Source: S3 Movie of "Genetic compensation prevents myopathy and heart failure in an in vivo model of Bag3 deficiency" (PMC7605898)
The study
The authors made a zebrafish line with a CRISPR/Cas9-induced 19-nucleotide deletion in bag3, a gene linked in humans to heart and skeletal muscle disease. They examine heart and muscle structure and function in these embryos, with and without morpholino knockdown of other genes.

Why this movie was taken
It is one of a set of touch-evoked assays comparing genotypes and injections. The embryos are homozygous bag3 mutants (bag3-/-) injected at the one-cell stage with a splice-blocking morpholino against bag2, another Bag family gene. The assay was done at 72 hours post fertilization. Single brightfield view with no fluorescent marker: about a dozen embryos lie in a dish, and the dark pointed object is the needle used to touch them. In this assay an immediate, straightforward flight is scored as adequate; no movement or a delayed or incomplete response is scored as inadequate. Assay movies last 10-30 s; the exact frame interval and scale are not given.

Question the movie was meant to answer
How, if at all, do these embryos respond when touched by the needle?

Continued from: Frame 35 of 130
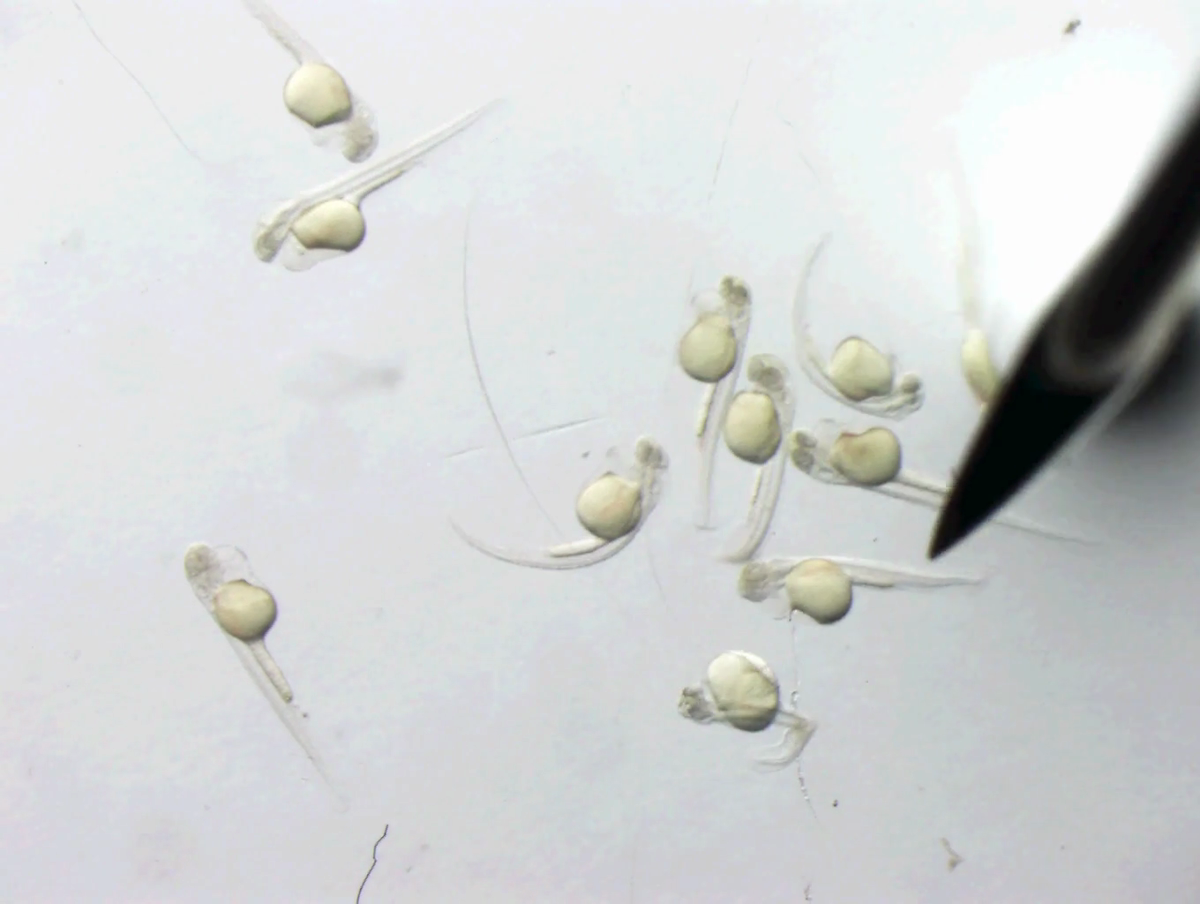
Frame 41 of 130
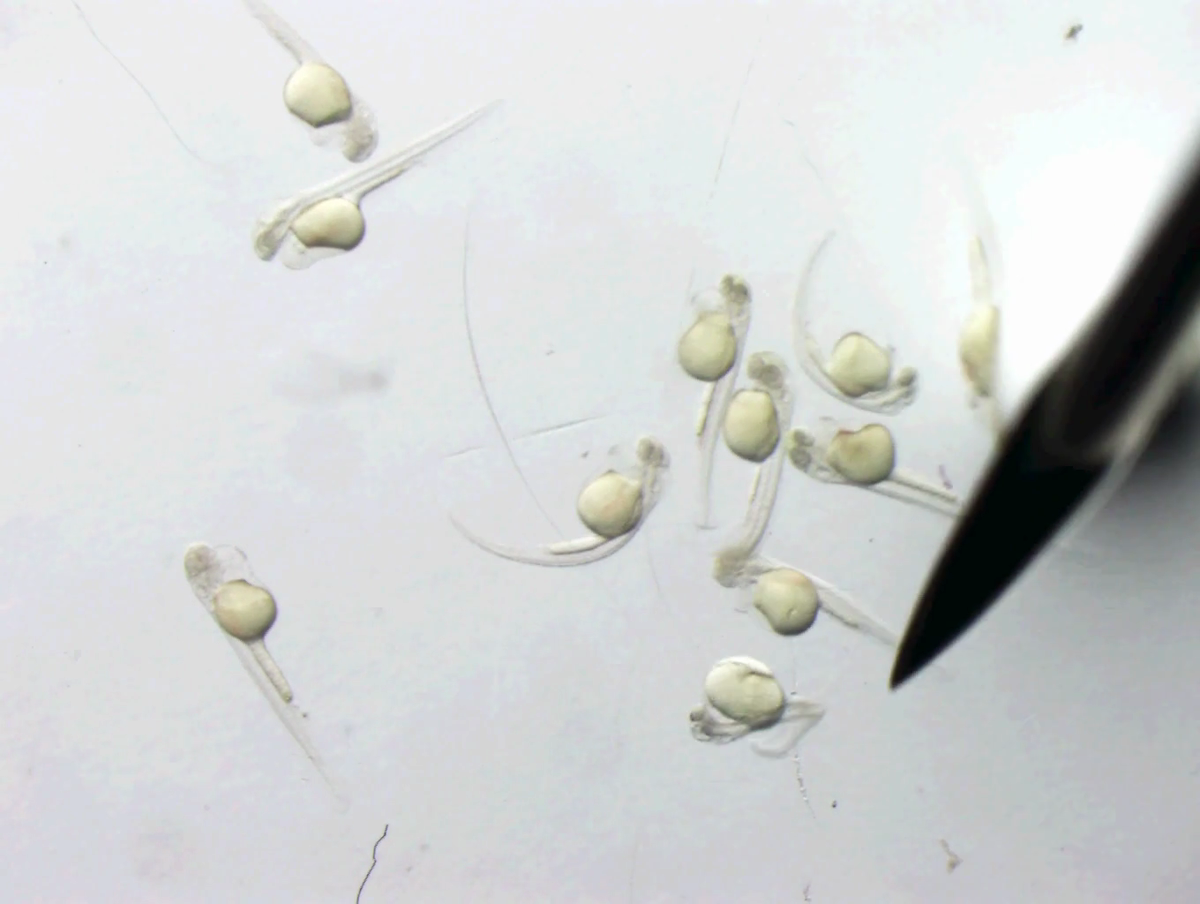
The embryo next in line gives a probable active response to touch, but it is weak. The needle tip comes down over its tail, clearly overlapping it for about two frames while the embryo lies still. Then (39), with the tip moving only slightly, its head blurs and its tail swings to the same side, making a shallow C-shaped bend. Pushing at the tail alone would not readily bend both ends that way, so trunk muscle on one side probably contracted. Touch, spinal circuit and muscle therefore seem connected in this animal, as in the first one touched.

The bend comes soon after contact but produces no swim. The yolk moves headward by about its own radius, the head stops against a neighbour's tail, and the body straightens and stays put within one frame. The needle follows the tail, so part of the shift may be pushing. A single bend without tail beats is an incomplete response, and fits weak muscle or an unsustained rhythm.

The embryo with the reddish patch stays straight under the shaft. The kinked-tail embryo's head and tail jump further around its still yolk in the last frame, probably another twitch.

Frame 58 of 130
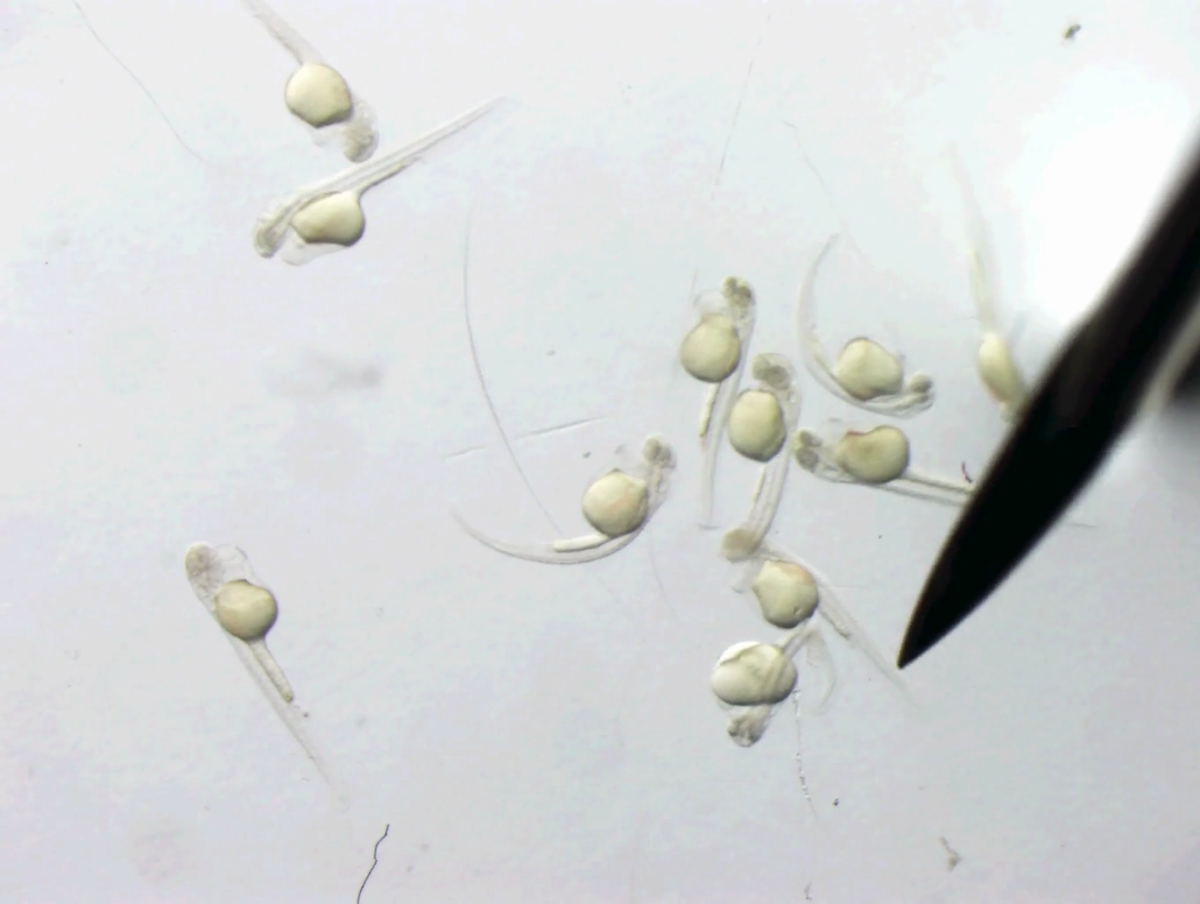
The needle tip now strokes the same embryo's tail repeatedly, and the animal still does not swim. Its head blurs slightly and its yolk shifts for one frame (52) as the tip presses, but it makes no second clear C-bend and no tail beats. Its body turns slightly, with the tail swinging the way the tip presses and the head moving the opposite way. That lever-like turn suggests passive pushing, with at most a very weak contraction. Habituation or fatigue could contribute, as could weak force, but this movie can't separate them.

The kinked-tail embryo, untouched by the needle, contracts clearly early in the interval. Its head smears and its folded tail is flung out almost straight for one frame (43), then folds again on the other side. Two smaller jumps follow (50 and 52), and head and tail end about a quarter turn further round in the same direction, with the yolk shifting only a little. The sudden straightening of a folded tail is hard to explain by stirred water, so its motor neurons and muscle probably drove it.

The embryo with the reddish patch remains straight beneath the shaft, with no sign of flight.

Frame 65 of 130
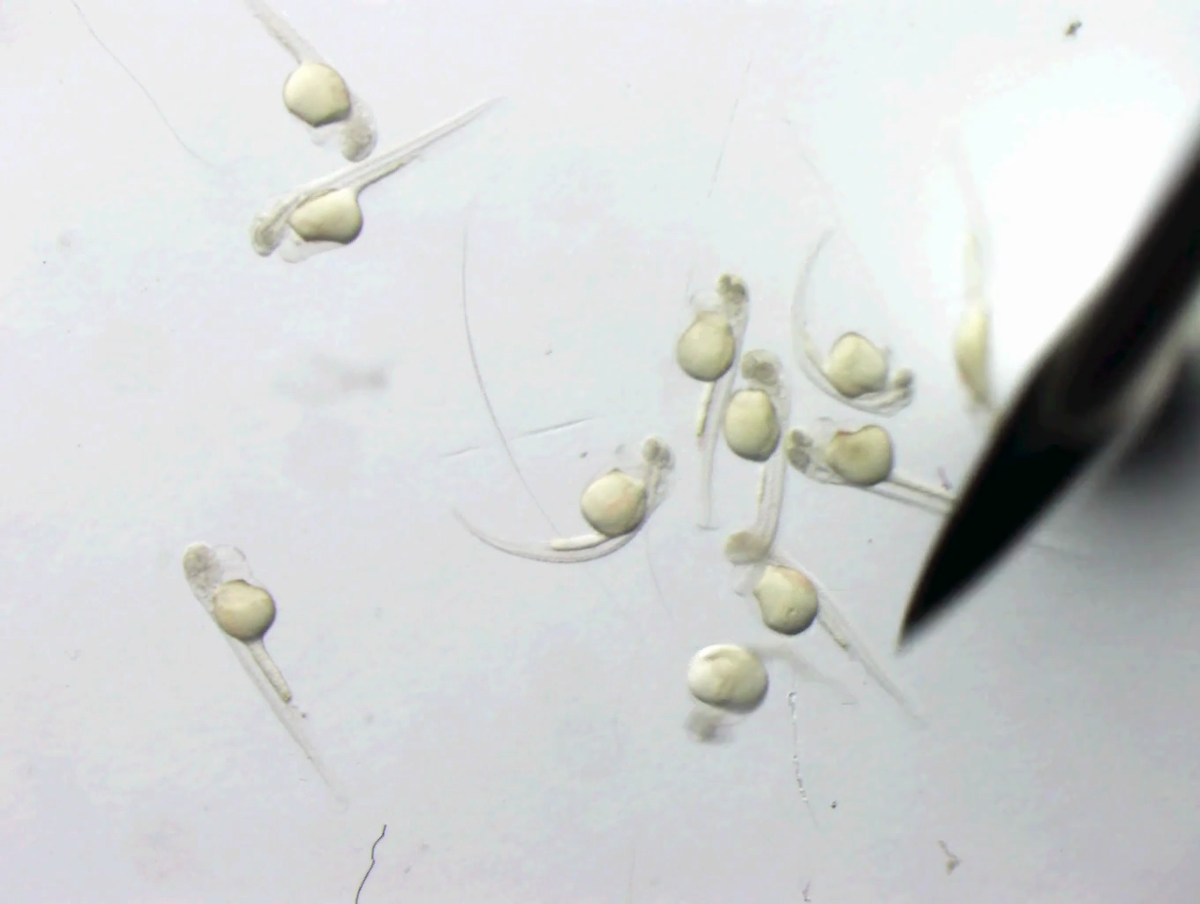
The kinked-tail embryo probably contracts its trunk again, adding to the evidence for working nerve and muscle in this animal. It is almost still until the last step, when its head and tail suddenly smear and the tail opens out from its folded position. Unlike in the earlier twitches, the yolk also shifts, by over half its radius and away from the needle, while adjacent embryos stay put. The needle had come close to its tail a few frames earlier and was lifting away when it moved, so touch or stirred water may have triggered the twitch, as could spontaneous firing. Contact is not clear. Whether tail beats follow cannot be seen yet.

The embryo whose tail was stroked remains unresponsive. The tip slides toward it and then back, and its tail lies straight again on release, with no second C-bend or delayed flight. Sensory failure seems less likely given its earlier weak bend, but habituation, fatigue and weak muscle all remain possible.

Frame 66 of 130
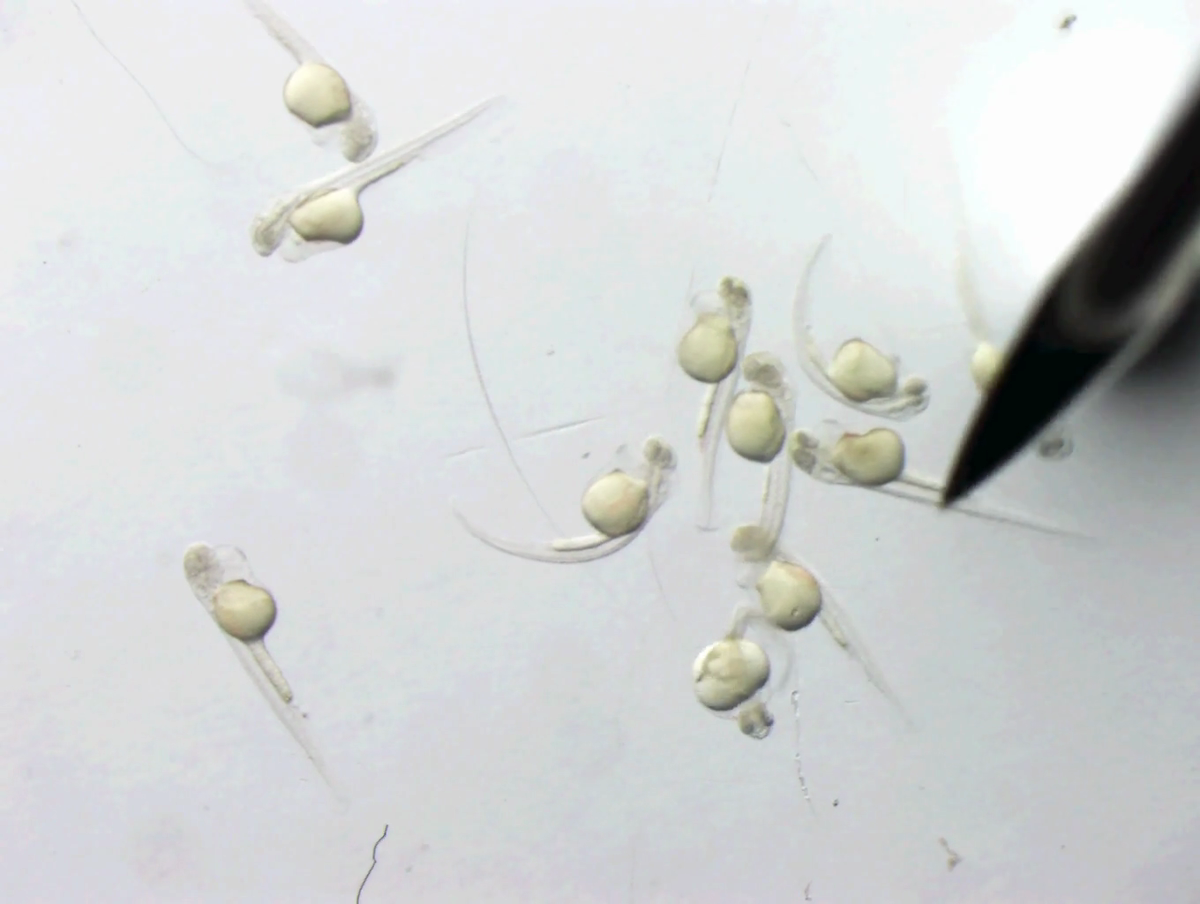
The kinked-tail embryo's contraction ends without becoming a swim. Its head and tail come back into focus after swinging the same way around the yolk, and the tail, opened out a moment ago, is folded back close beside the body. The yolk scarcely moves beyond the slight shift shared with its neighbours. One fast bend followed by refolding fits a brief burst of motor neuron firing into working muscle, with no visible rhythm of alternating tail beats. Tail beats between frames can't be ruled out, but they carried it nowhere.

The needle tip now comes into sharp focus on the tail of the embryo with the reddish patch, so contact is more likely than when the shaft merely crossed over it. Its trunk and tail stay straight on both sides of the tip, with no C-bend. Its small shift is probably refraction or a nudge. One frame is too short to rule out a delayed response.

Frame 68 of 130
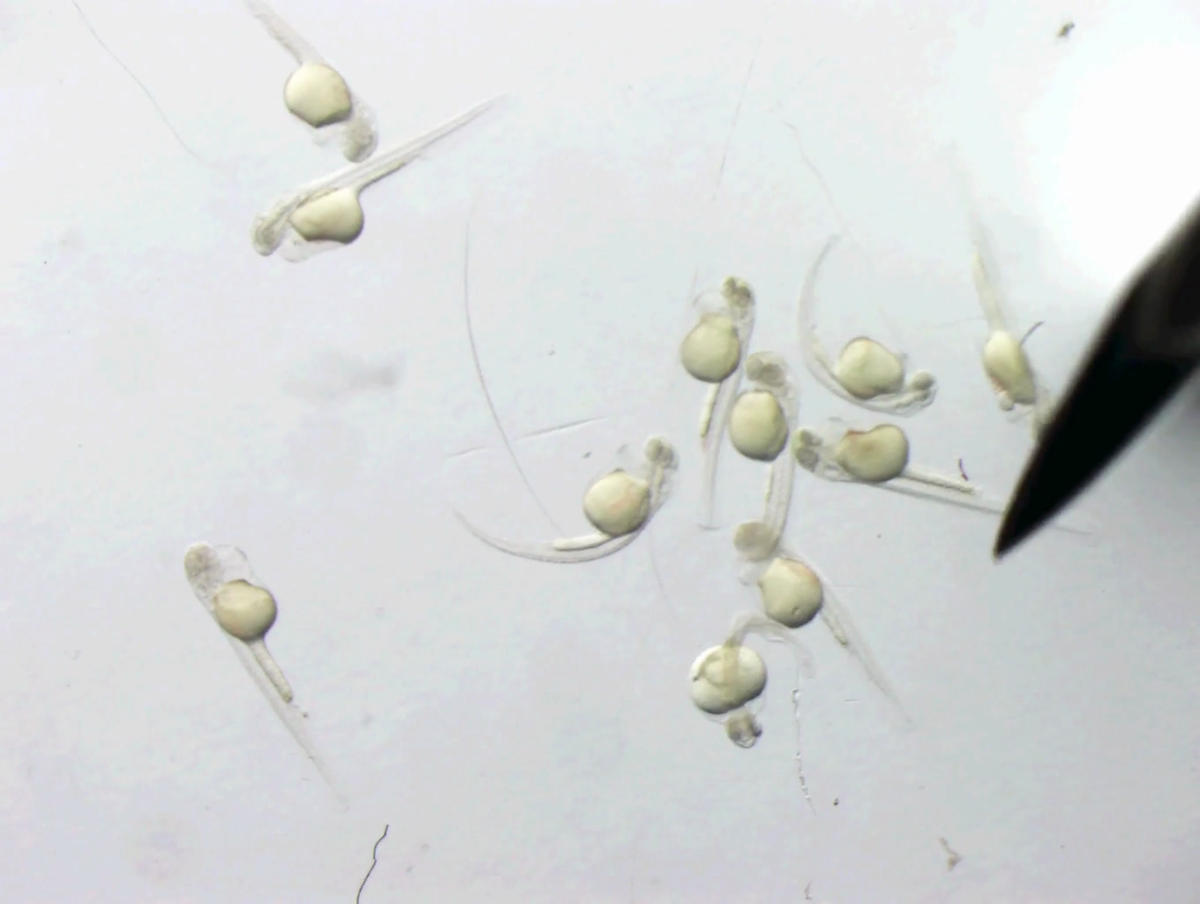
The embryo with the reddish patch still does not escape, although the needle gives it a more convincing tail test than before. The tip moves from its trunk toward the tail end and then across the tail, a path that should excite Rohon-Beard neurons in several segments if it is touching skin. The trunk and tail stay straight on both sides of the needle, and the head and yolk shift only slightly, along with neighbouring embryos. No C-bend follows, so an immediate response has probably failed. A late one remains possible, and stillness alone cannot separate lost sensation from muscle too weak to bend the body.

The kinked-tail embryo keeps turning slowly: its head and tail move the same way around a nearly stationary yolk, and the folded tail opens a little. There is no new smear, so this looks more like coasting and relaxation after its last twitch than a fresh contraction, and it still produces no swimming.

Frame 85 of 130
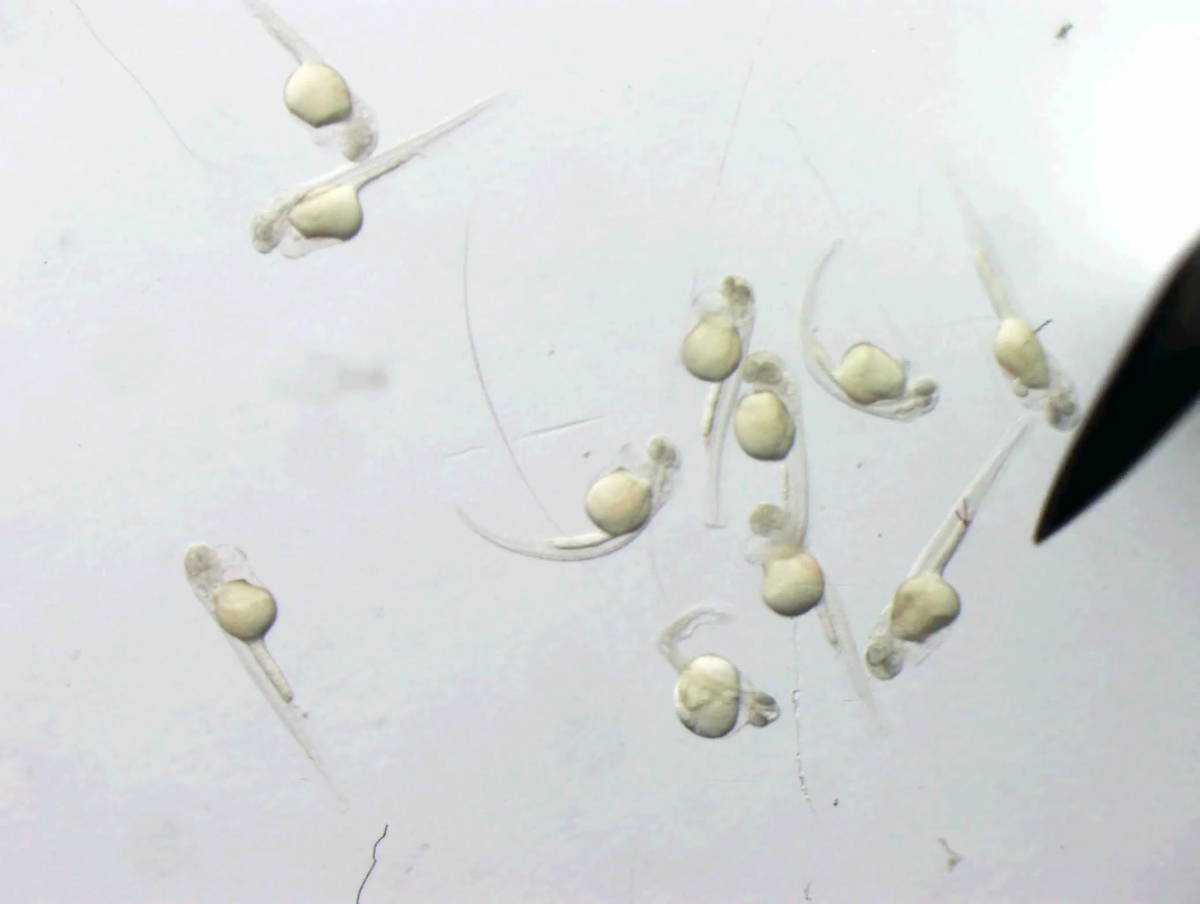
The embryo with the reddish patch finally makes an active escape, but only after repeated touch. It lies straight while the needle strokes its tail, lifts off and strokes again. The tip then returns to the tail end (82), and one frame later the body is blurred and sharply bent, with head and tail swung away from their old line. By the next frame it is straight again, turned by roughly a quarter turn, its yolk about two yolk diameters away. The tip barely moves and never reaches the yolk, so pushing cannot explain this. Touch sensation, spinal circuit and muscle must be connected in this animal. The bend comes quickly after the last contact but late after the first, so earlier touches may have fallen below threshold or added up. The path is a turn of about half a body length, and the animal stops as soon as it straightens, with no train of tail beats.

The kinked-tail embryo, far from the needle, twitches again (72-74): its head smears and its tail flips to the other side of the yolk. It smears once more just after the neighbour's escape (84), when stirred water could be the trigger.

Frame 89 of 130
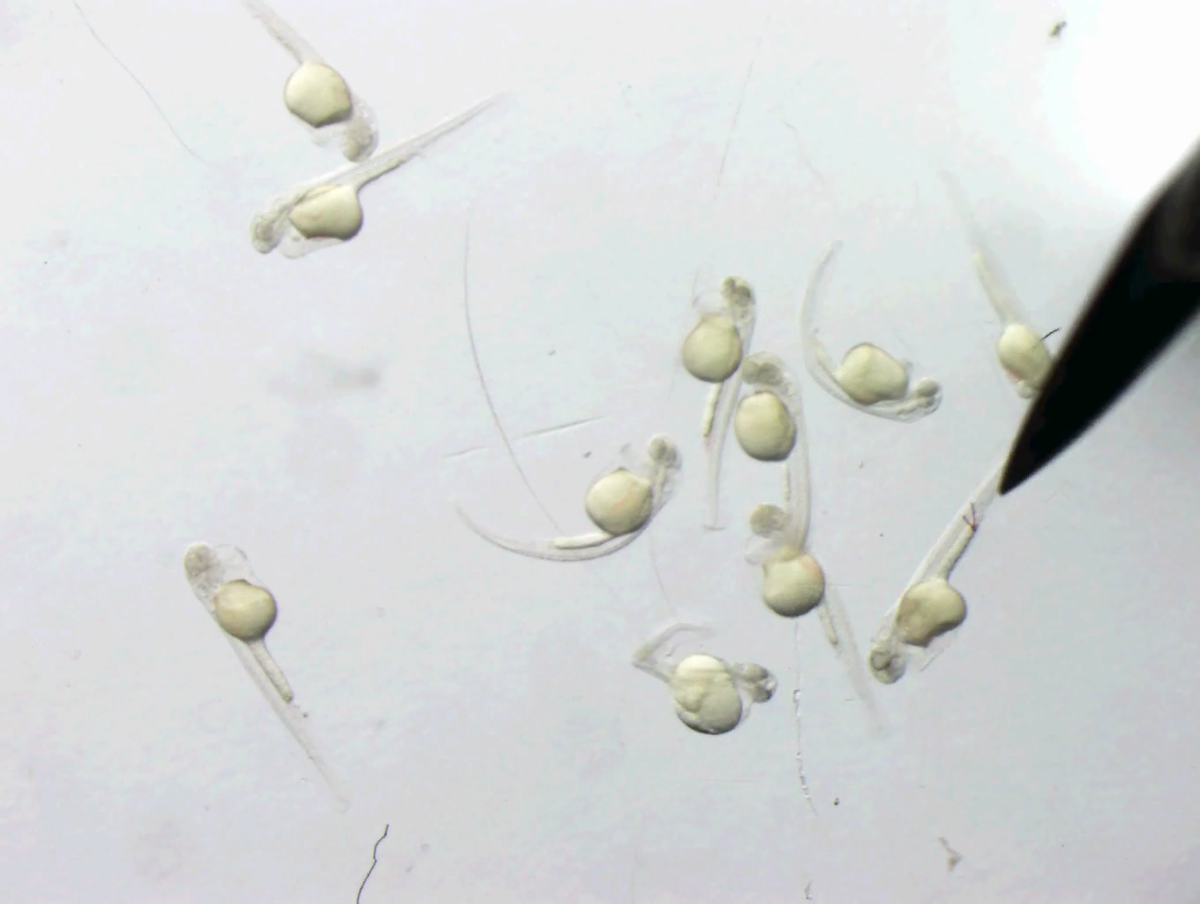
The late escape does not develop into sustained swimming. The reddish-patch embryo, recognisable by a dark fibre stuck to its tail, holds its new posture without further bends. Its motor output was therefore brief: touch could start a movement, but the spinal rhythm or muscle force behind it did not persist.

The needle now moves in over the distal tail of this same embryo, a further Rohon-Beard test, while its shaft passes over the neighbour's head without clear contact. Neither shows a C-bend. The small shift of both bodies follows the needle's approach and fits refraction or a nudge. The tip has been there only a frame or two, and this animal has already responded late once, so it is too early to score.

The kinked-tail embryo, far from the needle, probably twitches again. After holding still for most of the interval, its head and folded tail turn abruptly the same way around a nearly stationary yolk. This adds to the evidence for intermittent spontaneous firing into working muscle, still without propulsion.

